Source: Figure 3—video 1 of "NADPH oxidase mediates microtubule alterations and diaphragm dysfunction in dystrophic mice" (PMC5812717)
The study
The authors compare diaphragm muscle from wild-type mice, mdx mice (a model of Duchenne muscular dystrophy) and mdx mice lacking p47phox, which have no Nox2-derived reactive oxygen species. They examine microtubules, fibrosis, tissue stiffness, force and breathing.

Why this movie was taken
It is a sample recording of optical coherence elastography (OCE), used to estimate stiffness separately along (longitudinal) and across (transverse) the muscle fibres. A dissected diaphragm strip receives a focused air puff (about 150 µm wide, about 1 ms or less), and phase-sensitive optical coherence tomography records tissue displacement in a depth-resolved 2D view. This is the longitudinal measurement; the genotype is not stated. There is one panel with no fluorescent marker. Colours presumably code displacement, but no colour scale, puff position or scale bar is given. Imaging was at 62.5 kHz (16 µs time resolution); playback is 5000 times slower than real time. No clock is printed.

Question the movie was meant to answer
How does displacement of the diaphragm tissue vary with time and position along the longitudinal axis after an air puff?

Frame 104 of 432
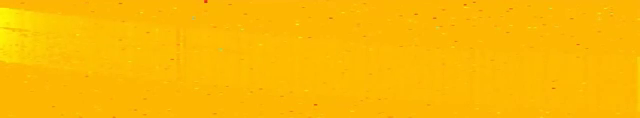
The diaphragm is the thin muscular sheet that drives inspiration. Its long, roughly parallel fibres shorten to generate force, while the connective tissue around them transmits that force and resists stretch. When the muscle is passive, its stiffness along the fibres comes from titin, the membrane-linked cytoskeleton, microtubules and extracellular collagen. In mdx muscle, loss of dystrophin weakens the link between cytoskeleton and matrix, and other work shows that the microtubule network becomes disordered (PMC6759837) and that the diaphragm accumulates collagen and stiffens (PMC9612445). The authors ask whether Nox2-derived oxidants contribute to this remodelling. The air puff here probes passive mechanics rather than contraction: a small push launches an elastic wave along the fibres, and in general stiffer tissue carries it faster.

The excised strip starts at rest, and one end begins to move only about 0.3 ms before this frame, while most of its length still remains near the background level. The displacement signal is strongest at that end and fades gradually along the fibre axis, so the puff probably landed there or just beyond, and the disturbance has only begun to spread. At that end the signal spans most of the strip's thickness but weakens toward the deepest layer, suggesting that the push enters from the superficial face. Without a colour scale, neither the direction nor the size of the movement can be read, and one frame cannot give wave speed or genotype.

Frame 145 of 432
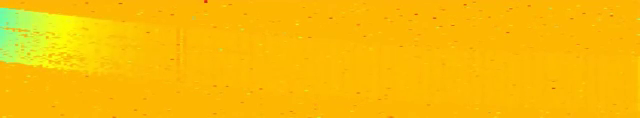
The muscle is still being loaded: displacement at the near end keeps climbing and the disturbance is spreading along the fibres. The colour code there passes through successive levels without reversing, and clearly displaced tissue now reaches roughly a fifth of the imaged length, about twice as far as before. The greatest displacement stays at that end, so no separate travelling crest has emerged and the tissue has not begun to recoil. The display holds each 16 µs sample for two or three movie frames, so one frame is worth about 7 µs. The step from the last note therefore took about 0.3 ms, and the puff was probably still pushing.

The whole thickness moves in the same sense, as expected if the thin sheet bends like a guided wave in a plate, but the deepest layer at the loaded end trails the superficial one. The fixed specks and the streak within it are probably pixels with unreliable phase rather than fibres standing still. Fibres, membrane-linked cytoskeleton and collagen presumably pass the load onward, but their separate contributions cannot be told apart here. The far tissue remains near baseline.

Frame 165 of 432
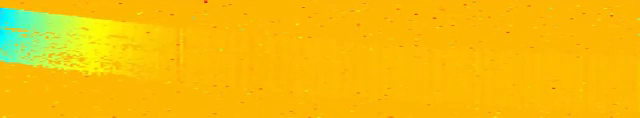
The muscle is still yielding at the near end and passing the deformation along its fibres, with no recoil yet. Displacement there rises steadily to a further level, each intermediate level moves outward in order, and visibly displaced tissue now reaches about a quarter of the imaged length. This took about 0.14 ms. The tissue has been moving in the same sense for about 0.4 ms since the first note and roughly 0.7 ms since motion began, which is still within the nominal length of the puff. Air pressure may therefore still be driving the end, opposed by elastic elements, inertia and viscous drag as fluid and matrix slide between fibres.

The profile remains a smooth decline from the loaded end, without a separate crest. The outward shift of a given level therefore mixes growing amplitude with propagation, and does not by itself give wave speed or stiffness. Superficial tissue at the loaded end still leads deep tissue. Farther along, the tissue shows only faint column-to-column flicker, not a clear arrival.

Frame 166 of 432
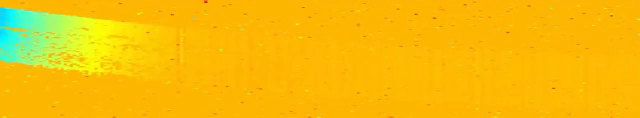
The muscle is still yielding under the push, and one further sample (16 µs) adds only a small increment of displacement. It counts as real motion rather than flicker because the whole near end shifts the same way: the highest level deepens at the edge and each lower level moves slightly along the fibres, while the unreliable pixels stay in place. Recoil has not begun, and the far tissue shows no clear arrival.

Near the loaded end, the deepest tissue has reached only about three quarters of the superficial displacement, and it crossed each level later, by roughly 0.1 ms. Probably the sheet is being slightly compressed or sheared through its thickness as well as bending, as fibres and matrix dissipate part of the load. In other work, surface motion can also bias phase readings from deeper tissue (PMC5745712). One step this short cannot show whether loading is slowing.

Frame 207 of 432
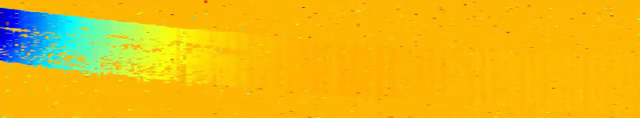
The muscle is still being displaced the same way, without recoil, and the deformation is spreading well along its fibres. The loaded end passes through several more levels to the strongest so far, and visibly displaced tissue now reaches roughly 40% of the imaged length. This took about 0.3 ms. The end has now moved in one sense for about 1 ms since motion began, comparable to the nominal puff, so the air jet alone could account for the rise so far, with inertia and viscous delay probably starting to add to it.

Strong and weak displacement levels have both advanced by about a tenth of the imaged length. That fits a leading flank travelling along the fibres, but growing amplitude could produce the same pattern, and the crest is still not separate. Superficial tissue still leads deep tissue slightly, so the sheet moves largely as a unit. Just beyond the flank, around mid-strip, the muscle now differs very slightly from background in the opposite sense, while the far tissue stays near baseline. A bending sheet can lift a little ahead of a depression, so this may be a flexural precursor. The loaded end may be nearing the limit of the displacement scale, which could hide a slowing there.

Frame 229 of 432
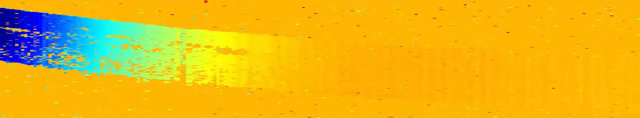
The muscle is still deflecting in the same sense and passing the load along its fibres, without visible recoil. Over about 0.15 ms, visibly displaced tissue extends from roughly 40% to 47% of the imaged length, and the intermediate levels shift outward by a similar 5-7%. Because strong and weak levels advance nearly together, a travelling flank remains likely, although rising amplitude still contributes. The faint opposite-sense zone ahead of the flank is stronger and has moved outward with it, as a flexural precursor should.

At the very edge, displacement has reached about the lowest colour on the scale, so a slowing there cannot be told from clipping. Tissue just inside it is still rising clearly. Motion has now lasted a little over 1 ms since it began, about the nominal length of the puff, so sustained air pressure is becoming a less likely sole driver.

Superficial tissue still leads slightly. An abrupt step near the loaded end stays fixed as levels pass, so it is probably a mismatch between recorded columns rather than a fibre boundary.

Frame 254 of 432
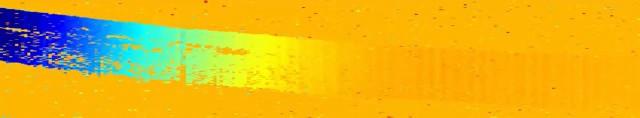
The muscle keeps deflecting in the same sense while the deformation travels past mid-strip, still without recoil. Over about 0.17 ms, the visible leading edge moves from roughly 47% to 53% of the imaged length. Weak and intermediate levels advance a similar 6-7%, the strongest levels only about 3-4%. Tissue between about a tenth and a third of the way along gains most, while tissue at about a twentieth of the length gains less and is slowing. That inner tissue has not reached the limit of the scale, so its slowing is probably real, as elastic resistance builds or the puff ends; the very edge is at the limit and cannot be judged. Motion has lasted about 1.3 ms since it began, somewhat longer than the nominal puff, so stored momentum and viscoelastic lag probably carry part of it.

Beyond the flank, the broad, faint opposite-sense zone keeps shifting outward and now covers most of the far half. Tissue-free regions show no such change, so it is not a display drift, and a flexural lift ahead of the depression remains the likeliest reading, though column noise is superimposed.

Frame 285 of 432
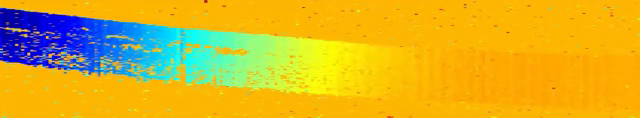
The loaded end has passed its peak deflection while its deformation continues down the fibres. Over about 0.2 ms, the near end stops deepening, and its strongest level retreats toward the edge late in the interval. At the edge itself the peak is hidden by the limit of the scale, but tissue just inside, which never reached that limit, also stops rising and starts to fall. This is therefore probably the first elastic recoil, with stretched titin, cytoskeleton and collagen overcoming inertia once the puff has gone, though the change is still small.

Tissue beyond it keeps moving in the original sense. The visible leading edge advances from roughly 53% to 63% of the imaged length and weak levels by about 10%, intermediate levels by 7-9%, and the strongest by only 2-3%. The profile is therefore now lengthening rather than moving outward unchanged, partly because its source has stopped rising, and perhaps also because a guided bending wave disperses or viscous losses between fibres and matrix smooth it. The opposite-sense zone also retreats ahead of the flank, strengthening the flexural-precursor reading. A separate crest has still not emerged.

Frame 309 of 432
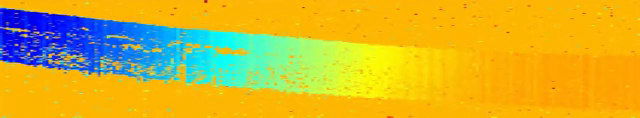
The muscle at the loaded end is now recoiling while tissue farther along the fibres is still being deflected. Over about 0.17 ms, displacement there falls step by step through both superficial and deep layers, and in tissue that was never at the limit of the scale, which confirms that the deflection has turned around. The deep layers, which trailed during loading, now nearly match the superficial ones, as expected of a short delay through the thickness. Stretched titin, cytoskeleton and collagen are probably now pulling the sheet back, and the slow return suggests viscous damping between fibres and matrix.

Tissue about a fifth of the way along changes little, as if near its own peak, while mid-strip displacement keeps increasing. Such position-dependent timing is the best evidence so far for a travelling wave rather than one deflection growing everywhere. The visible leading edge moves from roughly 63% to 70% of the imaged length, and weaker levels outrun stronger ones, so the flank keeps lengthening. The greatest displacement is still at the loaded end. The faint opposite-sense zone continues retreating ahead.

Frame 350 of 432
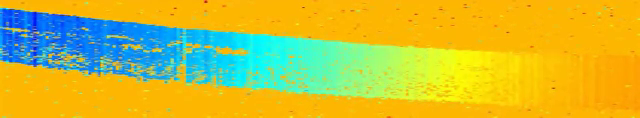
The muscle has now split into a recoiling region and a still-deflecting one. Over about 0.3 ms, the loaded end keeps giving back displacement through superficial and deep layers, while tissue about a fifth of the way along holds its peak and then just begins to ease. The first quarter has thus flattened into a broad plateau. The very edge now looks slightly less displaced than tissue just inside it, perhaps the first sign of a crest leaving the loaded end, though column-to-column variation is comparable.

About a third of the way along, displacement rises early in the interval, then nearly stalls, so the turnaround seen first at the loaded end is reaching this tissue later, as a travelling wave predicts. Beyond it, intermediate levels advance about 10-12% and the weakest about 15%, taking the visible leading edge to roughly 85% of the length, so the flank keeps lengthening even though its source is falling. The faint opposite-sense zone is now confined to the far end.

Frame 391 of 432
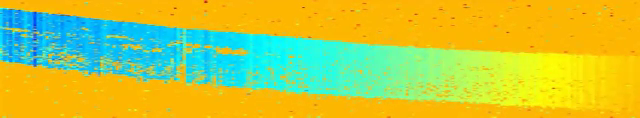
The muscle's recoil is now spreading along its fibres behind the outgoing deflection. Over about 0.3 ms, the loaded end keeps giving back displacement. Tissue about a fifth of the way along, which had only begun to ease, now falls progressively through its superficial and deep layers. A third of the way along, displacement eases slightly; near 40% it barely changes, and beyond that it still rises. This delayed turnaround, moving from near to far, strengthens the travelling-wave reading, with elastic elements such as titin and collagen probably restoring the sheet.

Weak levels advance about 13-14% of the imaged length and intermediate ones about 8-10%, and visible deflection nearly reaches the far end. The opposite-sense zone there fades and then disappears as the flank arrives, consistent with a flexural precursor. With the near end falling and the far end rising, the profile flattens into one broad bend longer than the field. No isolated crest is visible, so turnaround timing is probably a better guide to wave speed than crest position.

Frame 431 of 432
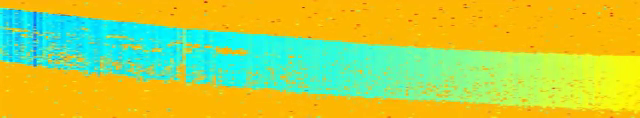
The muscle is still redistributing the push along its fibres: its nearer part recoils while its far part keeps deflecting. Over about 0.3 ms, displacement falls smoothly from the loaded end through the first quarter, in superficial and deep layers alike. Tissue a third of the way along also eases, and the tissue around 40-50%, which had been at or near its peak, now eases by a similar small amount. Near 60% displacement levels off. Beyond that, deflection still grows and now reaches the far edge, so the whole imaged length is displaced in the original sense.

The turnaround has therefore continued outward to about mid-strip. The loaded end is now barely more displaced than tissue a third of the way along, so the nearer part is almost a level shelf rather than a slope. A bending wave that disperses as it travels would broaden like this; strong viscous damping between fibres and matrix could also delay and flatten the peak, so turnaround timing may not measure elasticity alone. The earlier opposite-sense zone favours some bending.

The recording is essentially over, about 2.3 ms after the first note, with recoil incomplete. Whether the muscle returns fully cannot be judged, and without a length scale or comparison strip, neither can stiffness or genotype.

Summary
The diaphragm's fibres and connective tissue pass a brief push along the sheet through passive elasticity, inertia and internal friction. Titin, the cytoskeleton and collagen probably supply the restoring force, but none is resolved here. Times are after frame 104. The display holds each 16 µs sample for two or three frames, so one frame is about 7 µs and the times are approximate.

One end of the muscle began to move about 0.3 ms before frame 104. By 0.4 ms (frame 166) about a quarter of the imaged length was displaced, and by 1.05 ms (frame 254) about half. The loaded end turned around between about 1.0 and 1.2 ms (frames 250 to 280); its exact peak is hidden by the limit of the scale, but unclipped tissue beside it peaked in the same period. It was clearly recoiling by 1.4 ms (frame 309), while tissue farther along still deflected. Its rise lasted about as long as the nominal puff, so the puff may have driven most of it. Turnaround then spread outward, reaching about a third of the length by 1.8 ms and about half by 2.1 ms. By 2.3 ms (frame 431) the whole imaged length was displaced in the original sense. The loaded end had returned only to about the level it passed at 0.4 ms, so recoil was incomplete.

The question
The movie answers partly. Displacement is greatest at the loaded end and declines along the fibres, until the nearer 40% becomes almost level at the end. Distant tissue moves later and had reached less displacement by the end. Frames 104, 166 and 254 show the spread. Frames 285 and 309 show the loaded end turning back while mid-strip tissue keeps rising, and frames 350 to 431 show that turnaround moving outward to about mid-strip. A given weak displacement level advances at a nearly steady rate, roughly 45% of the imaged length per millisecond, and keeps advancing after the loaded end has begun to fall. The turnaround and the opposite-sense zone move outward at broadly similar rates. This supports a travelling, broadening disturbance, although viscous lag could contribute. No isolated crest appears, and distal tissue has not peaked by the end. Without colour and length scales, puff timing or a transverse recording, amplitude, absolute wave speed, stiffness, anisotropy and genotype effects cannot be judged.

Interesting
1. A faint opposite-sense zone, only about 3% of the peak displacement, travels and strengthens ahead of the deflection (from about frame 180 to 360). Tissue-free regions do not show it. The sheet may lift slightly as it bends, so thickness and tension could affect apparent stiffness, as theory for thin muscle and plates predicts (PMC8993425). Confidence is good that it is there and moderate for the cause. Repeated puffs, a no-puff control and varied strip tension would test it.

2. Deep tissue near the loaded end trails superficial tissue by roughly 0.1 ms during loading, then almost catches up by the time of recoil. Fibres or matrix layers may compress or shear, perhaps differently where collagen accumulates. Surface motion biases deeper phase (PMC5745712), but a fixed bias would not shrink with time. Confidence is moderate for the delay and low for the cause. Surface-corrected data, puffs from the opposite face and matched collagen histology would test it.

3. Recoil is about twice as slow as loading: unclipped tissue beside the loaded end takes about 0.5 ms to climb from a middle level to its peak and about 1.2 ms to fall back to it. The muscle may be damped, or bending slowly and returning without a push to drive it. Confidence is good for the ratio and low for the cause. Viscoelastic fits across genotypes, with microtubule depolymerisation or collagenase, could separate contributions.

